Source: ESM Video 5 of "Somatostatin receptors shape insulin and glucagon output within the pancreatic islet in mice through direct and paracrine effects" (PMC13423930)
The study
The authors image islets isolated from mice that carry genetically encoded sensors for calcium or cyclic AMP, and test how the hormone somatostatin (SST), made by delta cells, acts on alpha cells (glucagon) and beta cells (insulin).

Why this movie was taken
It tests drugs that each block one SST receptor. One intact islet from a β-actin-Cre × GCaMP6s mouse is kept under continuous perfusion; alpha, beta and delta cells all express the calcium sensor GCaMP6s (green, brighter when calcium rises). Printed labels name the solution present: 5.5 or 16.8 mM glucose, and added compounds. The experiment uses an amino acid mixture (glutamine, alanine, arginine, 2 mM each), SST (100 nM), an SSTR2 antagonist and an SSTR3 antagonist (500 nM each), and adrenaline (100 nM) at the end to help tell alpha from beta cells. Single panel; the printed clock runs from 0 to 160 min. No scale bar is visible in the frames seen. The opening text is a flashing warning. The soundtrack encodes mean intensity: lower pitch beta cells, higher pitch alpha cells.

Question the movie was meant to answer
How does calcium in the different islet cells change with nutrients, SST and each receptor antagonist, and do cells differ?

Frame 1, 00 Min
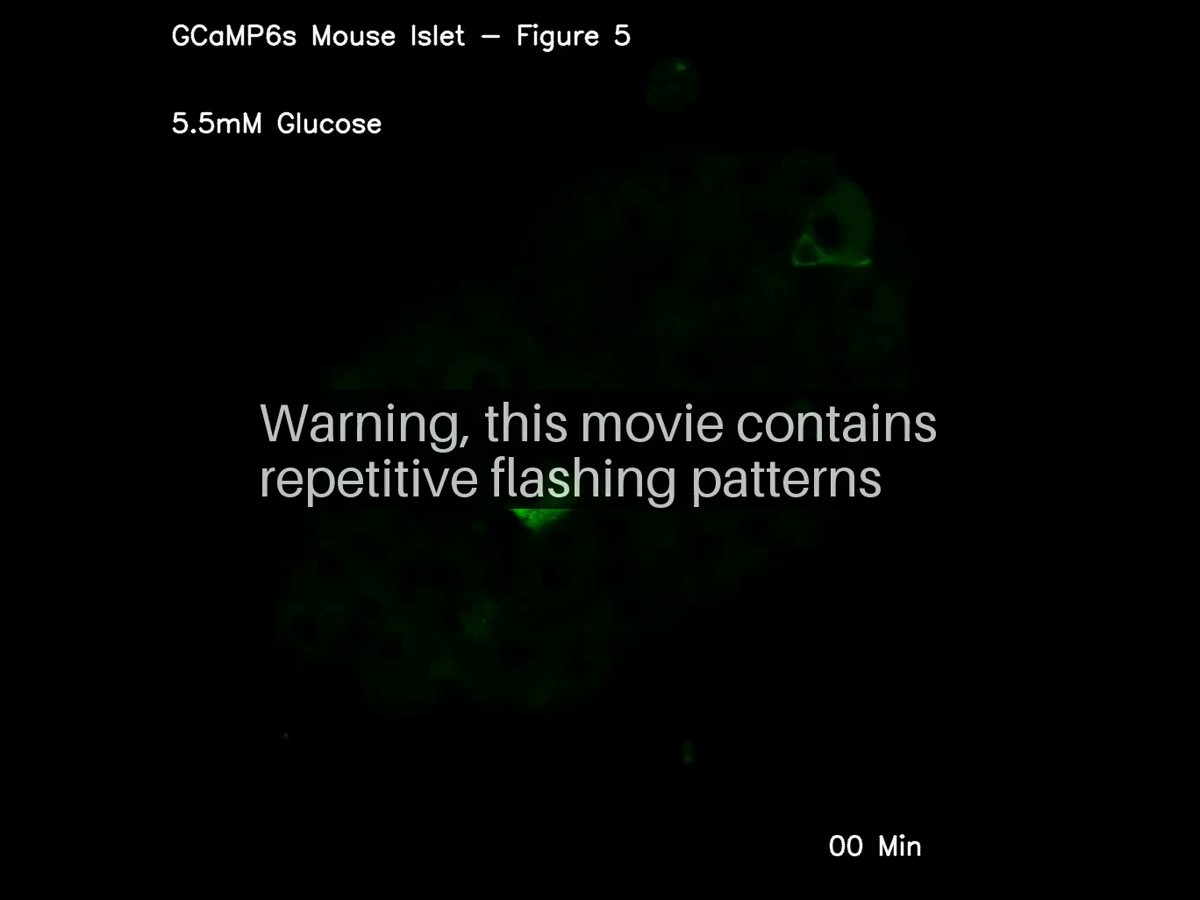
This is an intact mouse islet, a cluster of electrically excitable endocrine cells. Beta cells, the majority in mouse islets, burn glucose to raise ATP, which closes K-ATP channels; the membrane depolarises, calcium enters through voltage-gated channels and insulin is released. Gap junctions couple beta cells, so they tend to fire together. Alpha cells fire more independently, and amino acids and adrenaline stimulate them to release glucagon. Delta cells restrain both neighbours with somatostatin, whose Gi-coupled receptors open potassium channels, inhibit calcium channels and lower cAMP. From other work, SSTR2 dominates in mouse alpha cells and SSTR3 is prominent in beta cells; blocking each in turn should show which receptor holds back which cell.

At 5.5 mM glucose most of the islet is at rest. GCaMP6s is uniformly dim across the tissue, with nuclei showing as dark holes because the sensor stays mostly in the cytoplasm. This fits beta cells below their usual threshold of roughly 7 mM, with K-ATP channels still open. A few cells stand out: one bright cell in the interior, partly hidden by the warning text, and a small group at the islet edge with signal along its borders. These could be active alpha or delta cells, but high sensor expression or damage could look the same in one frame.

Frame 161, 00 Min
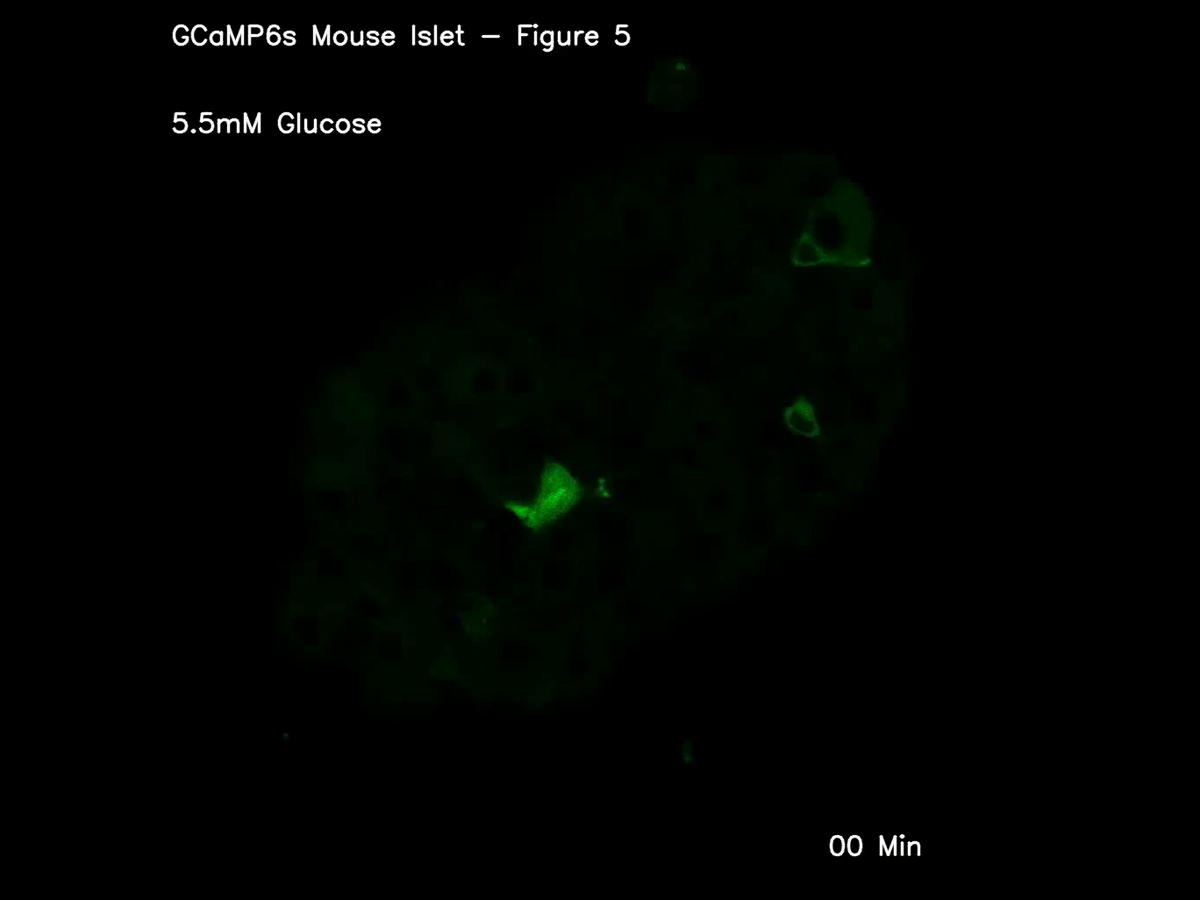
The islet has not visibly changed: beta cells remain quiet at 5.5 mM glucose, and the dim GCaMP6s signal across most of the tissue gives no sign of a coordinated calcium wave. Removal of the warning text only uncovers cells that were already there.

The bright interior cell is now seen whole, with an irregular body tapering into a short process. That shape would suit a delta cell, which in other work extends neurite-like processes and can be active at glucose levels below the beta cell threshold, but shape alone cannot identify it. No dark nucleus is evident in it, so the section may miss the nucleus, or the sensor may have entered it, as happens in stressed or overexpressing cells. A smaller cell toward the islet edge has a bright cytoplasmic rim around a dark nucleus, as expected with normal sensor exclusion. Its position suits an alpha cell, which in mouse islets lie mostly at the periphery; responses to amino acids and adrenaline will test that guess.

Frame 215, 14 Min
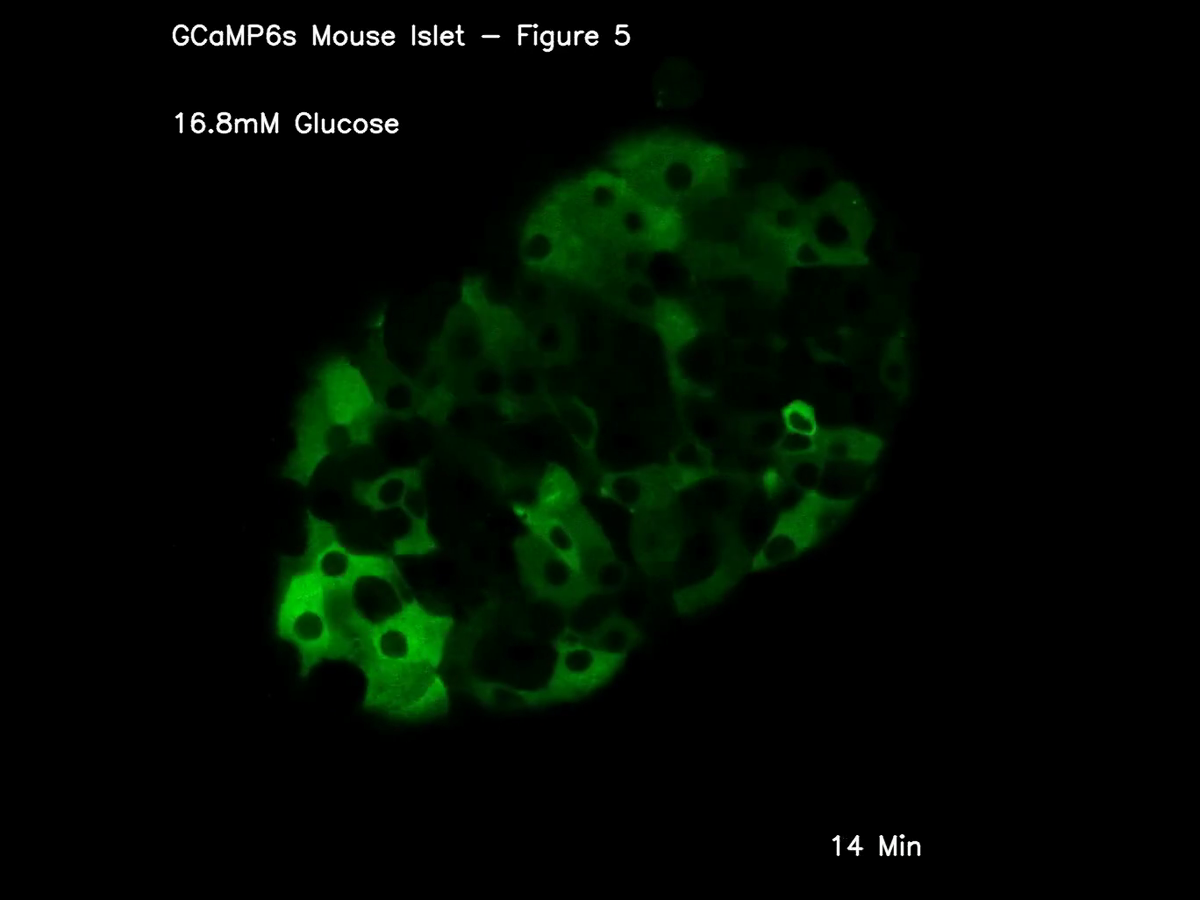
The islet answers 16.8 mM glucose in two steps. At about 13 min, while most beta tissue is barely above rest, almost all of the cells that had flickered one by one at 5.5 mM light together. They have narrow bodies and thin processes, and the small rimmed cell near the edge joins them. Delta cells in live mice have such processes, spike at about 5.5 mM glucose and quicken when glucose rises (PMC6697679), so these are probably delta cells. The beta cells follow by 14 min in broad groups of adjoining cells with dark nuclei, as ATP probably closes their K-ATP channels and voltage-gated channels let calcium in. The group at one end is brightest and other cells lag.

Before the switch these probable delta cells had lit and faded independently, in bursts shorter than a minute, including an elongated cell with a long process at 4 and 10 min. Their shared onset shows a common glucose trigger rather than chance. The interior bright cell, by contrast, only dims by about a tenth, which favours high sensor expression or stress over spiking.

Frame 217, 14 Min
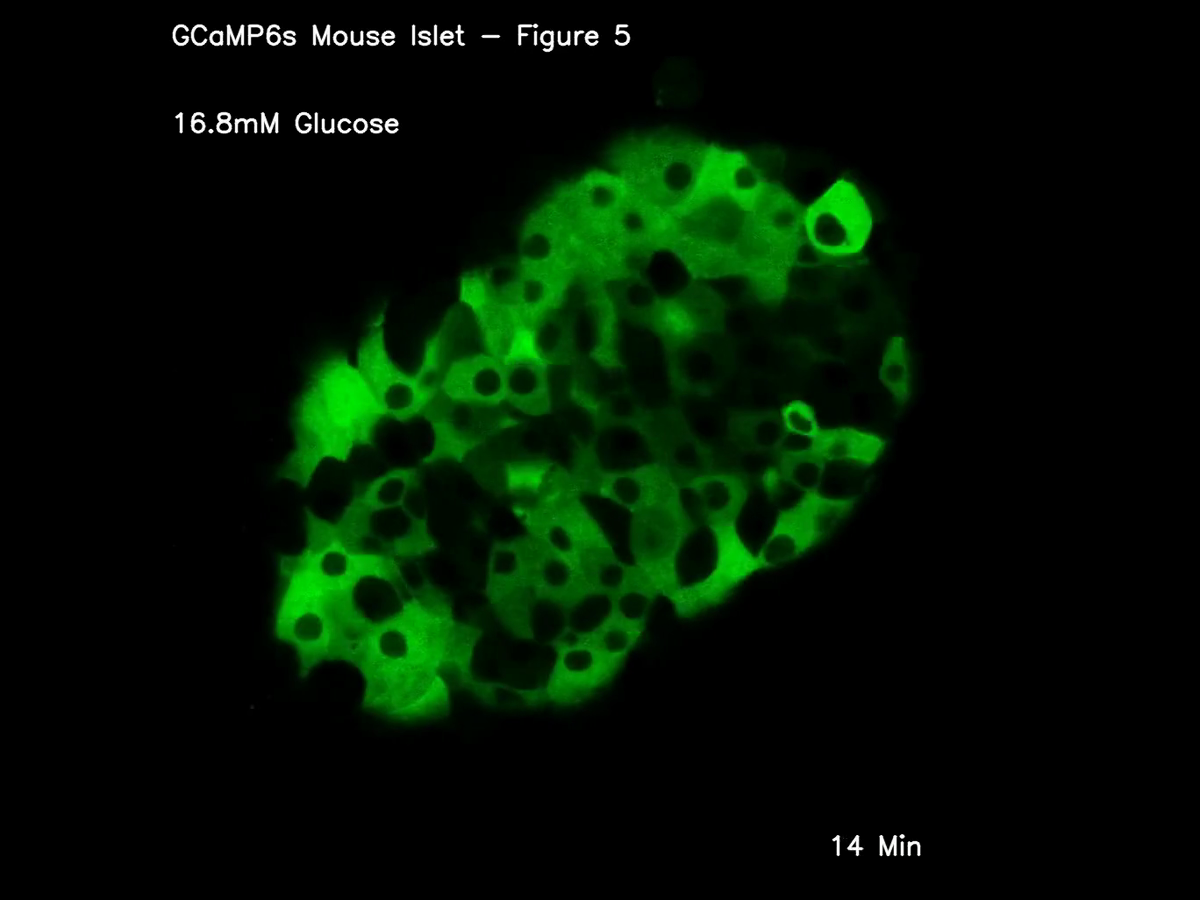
More beta cells have joined the glucose response, and recruitment is fast: within the same clock minute, GCaMP6s brightens across most of the islet. Many cells that were dim a moment ago, including those between the two early groups, were therefore lagging rather than short of sensor. The first responders stay bright as others join, which suits the sustained first-phase calcium rise known from other work better than a brief wave passing through. Each cell probably crosses threshold as its own K-ATP channels close, with current through gap junctions pulling neighbours along; two time points cannot separate these contributions.

Recruitment is incomplete. A block of interior tissue toward one side stays dim, and some whole cells remain dark among active neighbours, so they may be late, non-beta or poorly expressing. One large cell at the edge surges well above its neighbours, through either stronger calcium entry or more sensor. The small rimmed cell hardly changes, so it is not following the beta-cell rise.

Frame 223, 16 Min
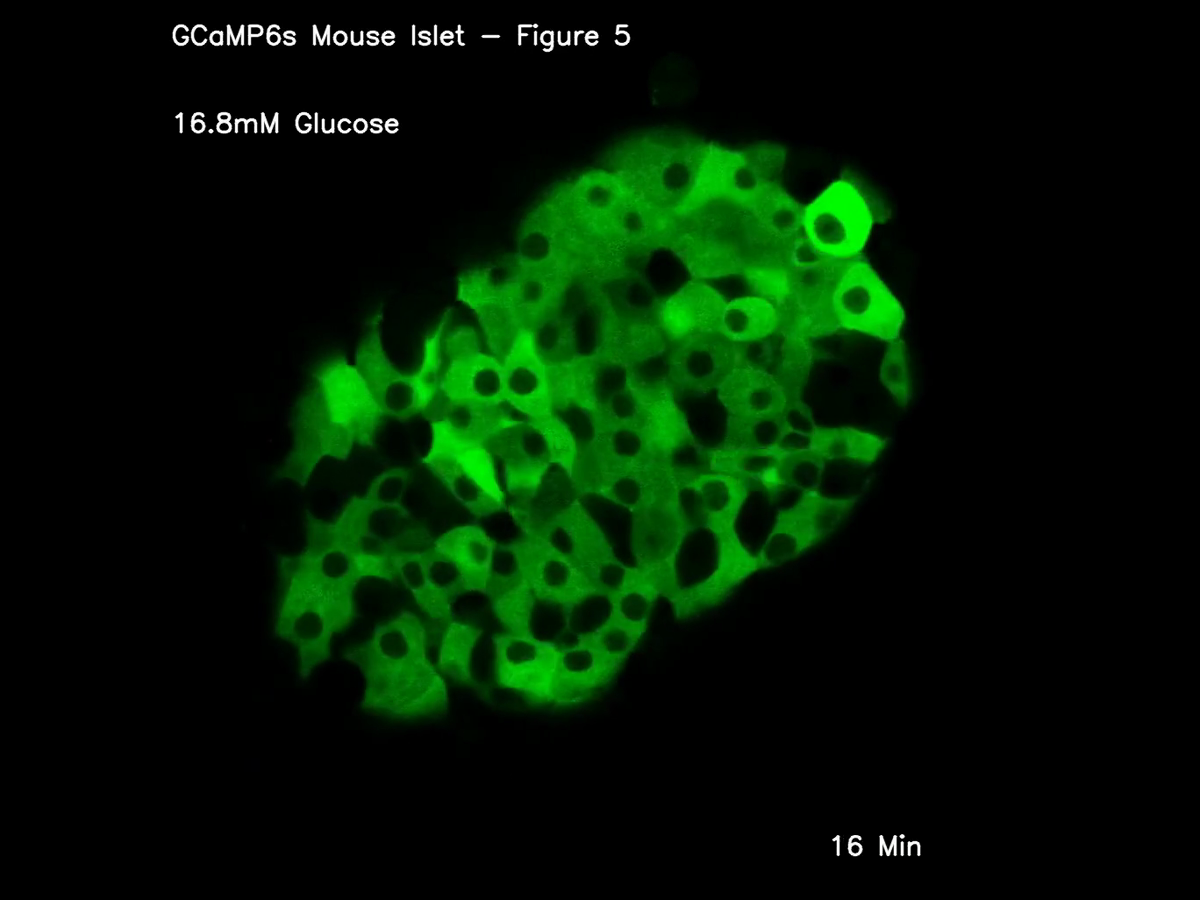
The beta-cell response has spread to nearly the whole islet. The interior block that was dim at 14 min fills in progressively, first its central part, then the cells toward the far side, and by 16 min individual cytoplasms with dark nuclei are bright there. These were late beta cells, so the earlier possibility that the block was non-beta or poorly expressing now looks wrong for most of it. The staggered order suggests that cells differ in metabolism or coupling, though uneven arrival of glucose could contribute.

The first-responding end group has meanwhile dimmed strongly, so early and late cells are already out of phase. Its first calcium peak is probably giving way to oscillation.

The small rimmed cell, which rose ahead of the beta cells, fades over about two minutes as they peak. A brisk early response that subsides suits a delta cell better than an alpha cell restrained by glucose. The interior cell that was brightest at 5.5 mM begins to lose its signal just as its neighbours switch on. A resting cell would not fade at that moment, so it may be losing its sensor as its membrane fails, or being pushed out of the plane. A patch at the far edge and several whole cells remain dark, either silent or lacking sensor.

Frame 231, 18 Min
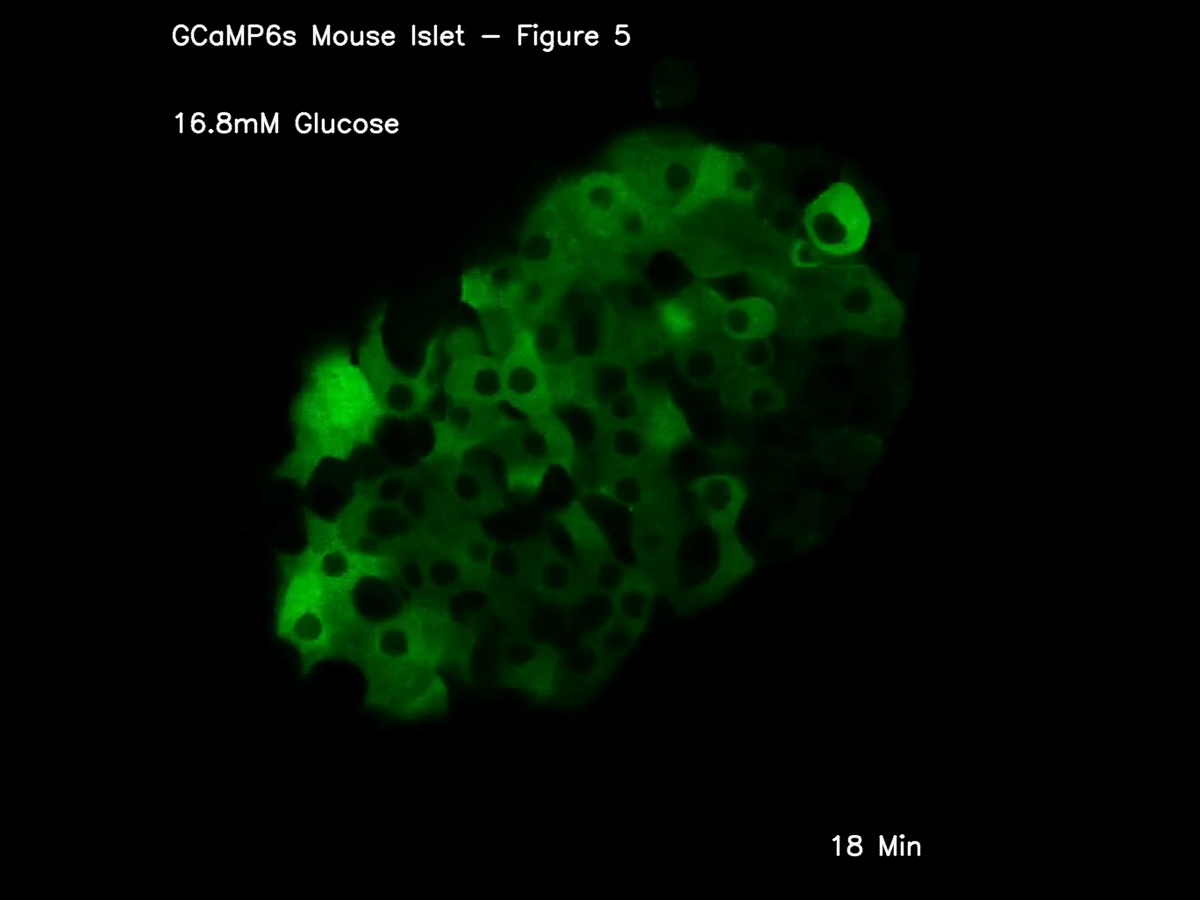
The islet's first beta-cell calcium rise is ending and its regions are falling out of step. One end dims first, within minute 16, then recovers and by 18 min contains the brightest beta cells. The opposite flank holds its signal until about 17 min, then fades almost to background, along with much of the lower interior. Renewed calcium entry at one end argues against bleaching as the main cause. The pattern fits first-phase relaxation giving way to regional oscillations: beta cells repolarise, probably as calcium-activated and K-ATP currents grow, while gap junctions keep neighbours roughly together without binding the whole islet. Delta-cell somatostatin could also contribute.

The elongated cell that fired at 4 and 10 min, beside the re-brightening end, lights again for about a minute and is gone by 18 min, still on its own timing, as expected of a delta cell. The interior cell that was brightest at rest has now lost nearly all its signal, leaving a dark gap among active beta cells. It has probably died or left the plane, which settles the earlier doubt: its steady brightness was a sign of an unhealthy cell rather than of firing.

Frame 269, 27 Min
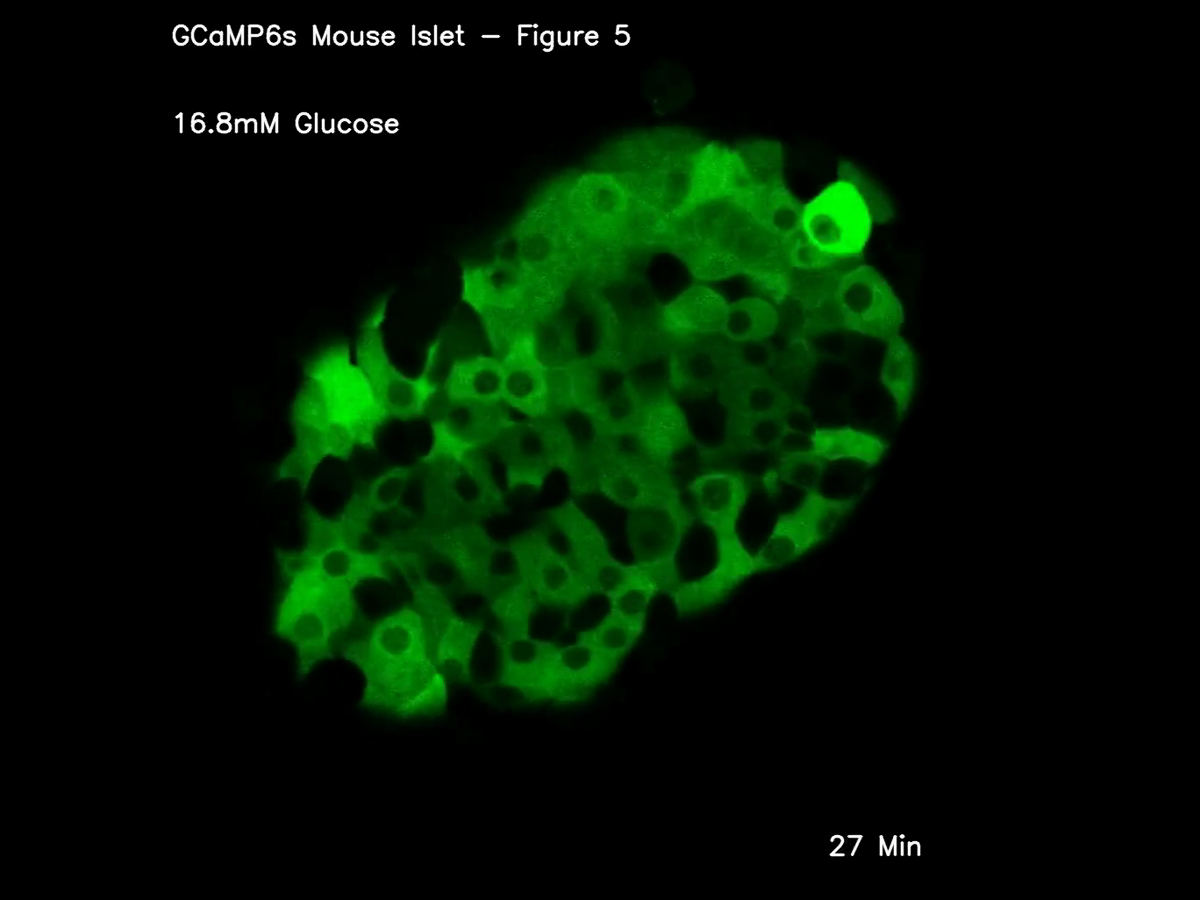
The beta cells have moved from their first calcium rise into repeated oscillations at constant 16.8 mM glucose. The low-calcium flank recovers from 19 min, while one end and the lower interior rise at 19, partly relax by 21, and reach a trough in the lower interior at 22. Neighbours across a sharp border stay bright then, so coupling binds local groups more tightly than the whole islet. That region recovers by 24; the end group dips at 26, and by 27 most of the islet is active together. Cycles of minutes suit slow metabolic oscillations gating K-ATP channels, though widely spaced samples could hide faster ones.

The large bright edge cell dims at 19 as much of the islet rises, yet peaks with it at 27, so its phase is not fixed and its identity stays open. Several whole cells stay dark through every cycle, which increasingly suggests little sensor, or non-beta cells silent in high glucose.

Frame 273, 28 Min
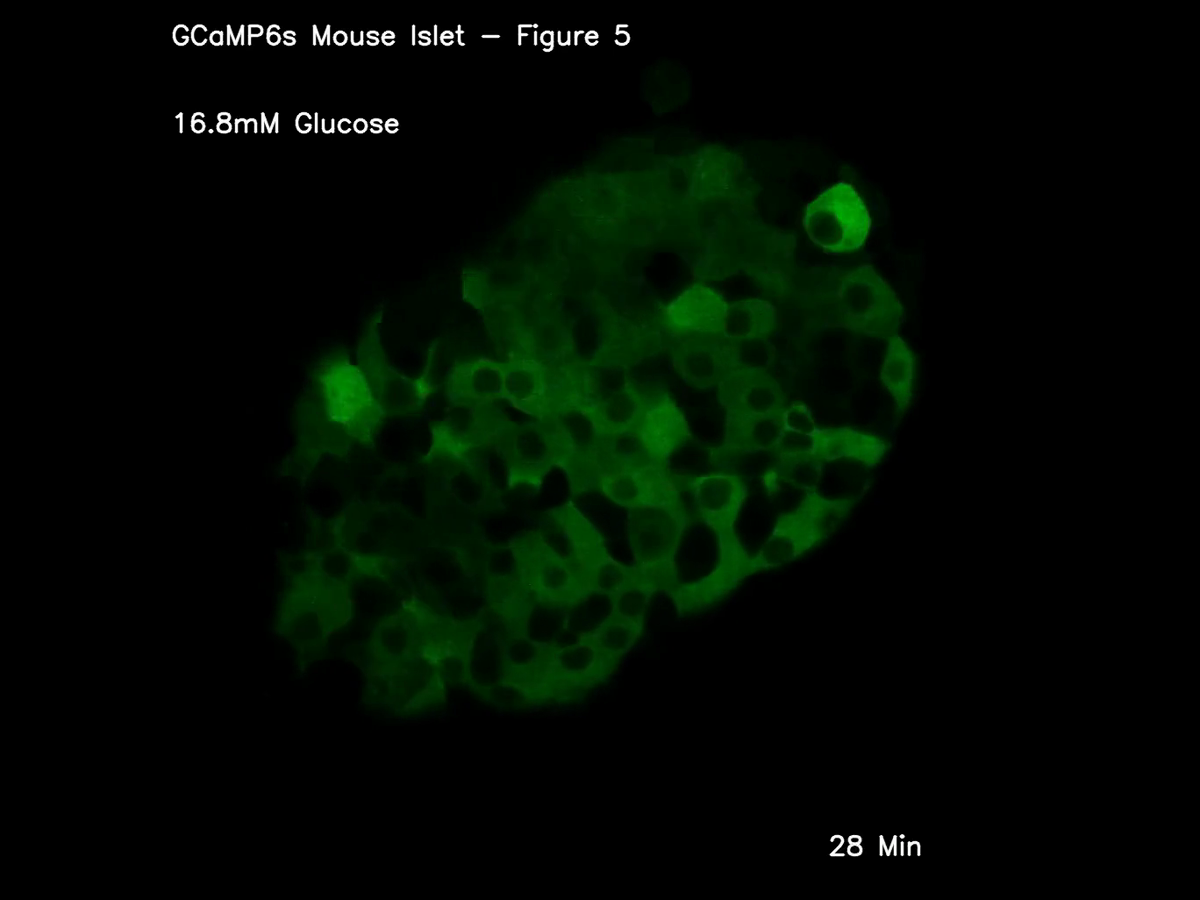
Beta cells across much of the islet now end their shared active phase almost together. Calcium falls modestly at first, then steeply, all within about a clock minute. The broad flank beside the large bright edge cell drops almost to background, and the opposite end falls too, while cells along the lower flank and some in the interior hold more of their signal. Repolarisation probably closes voltage-gated calcium channels, and pumps then clear the calcium; K-ATP and calcium-activated potassium currents are likely drivers. Such a near-simultaneous fall in distant regions suggests broader coordination than at 22 min, though the lagging flank shows it is still incomplete.

The large edge cell dims along with its neighbours, which now favours a coupled beta cell with high sensor expression. A small rimmed cell near the side edge instead brightens as the beta cells begin to fall and stays lit. Its opposite behaviour argues against a simple loss of illumination and again suits an alpha or delta cell, perhaps released from restraint, but firing independently by chance is equally possible.

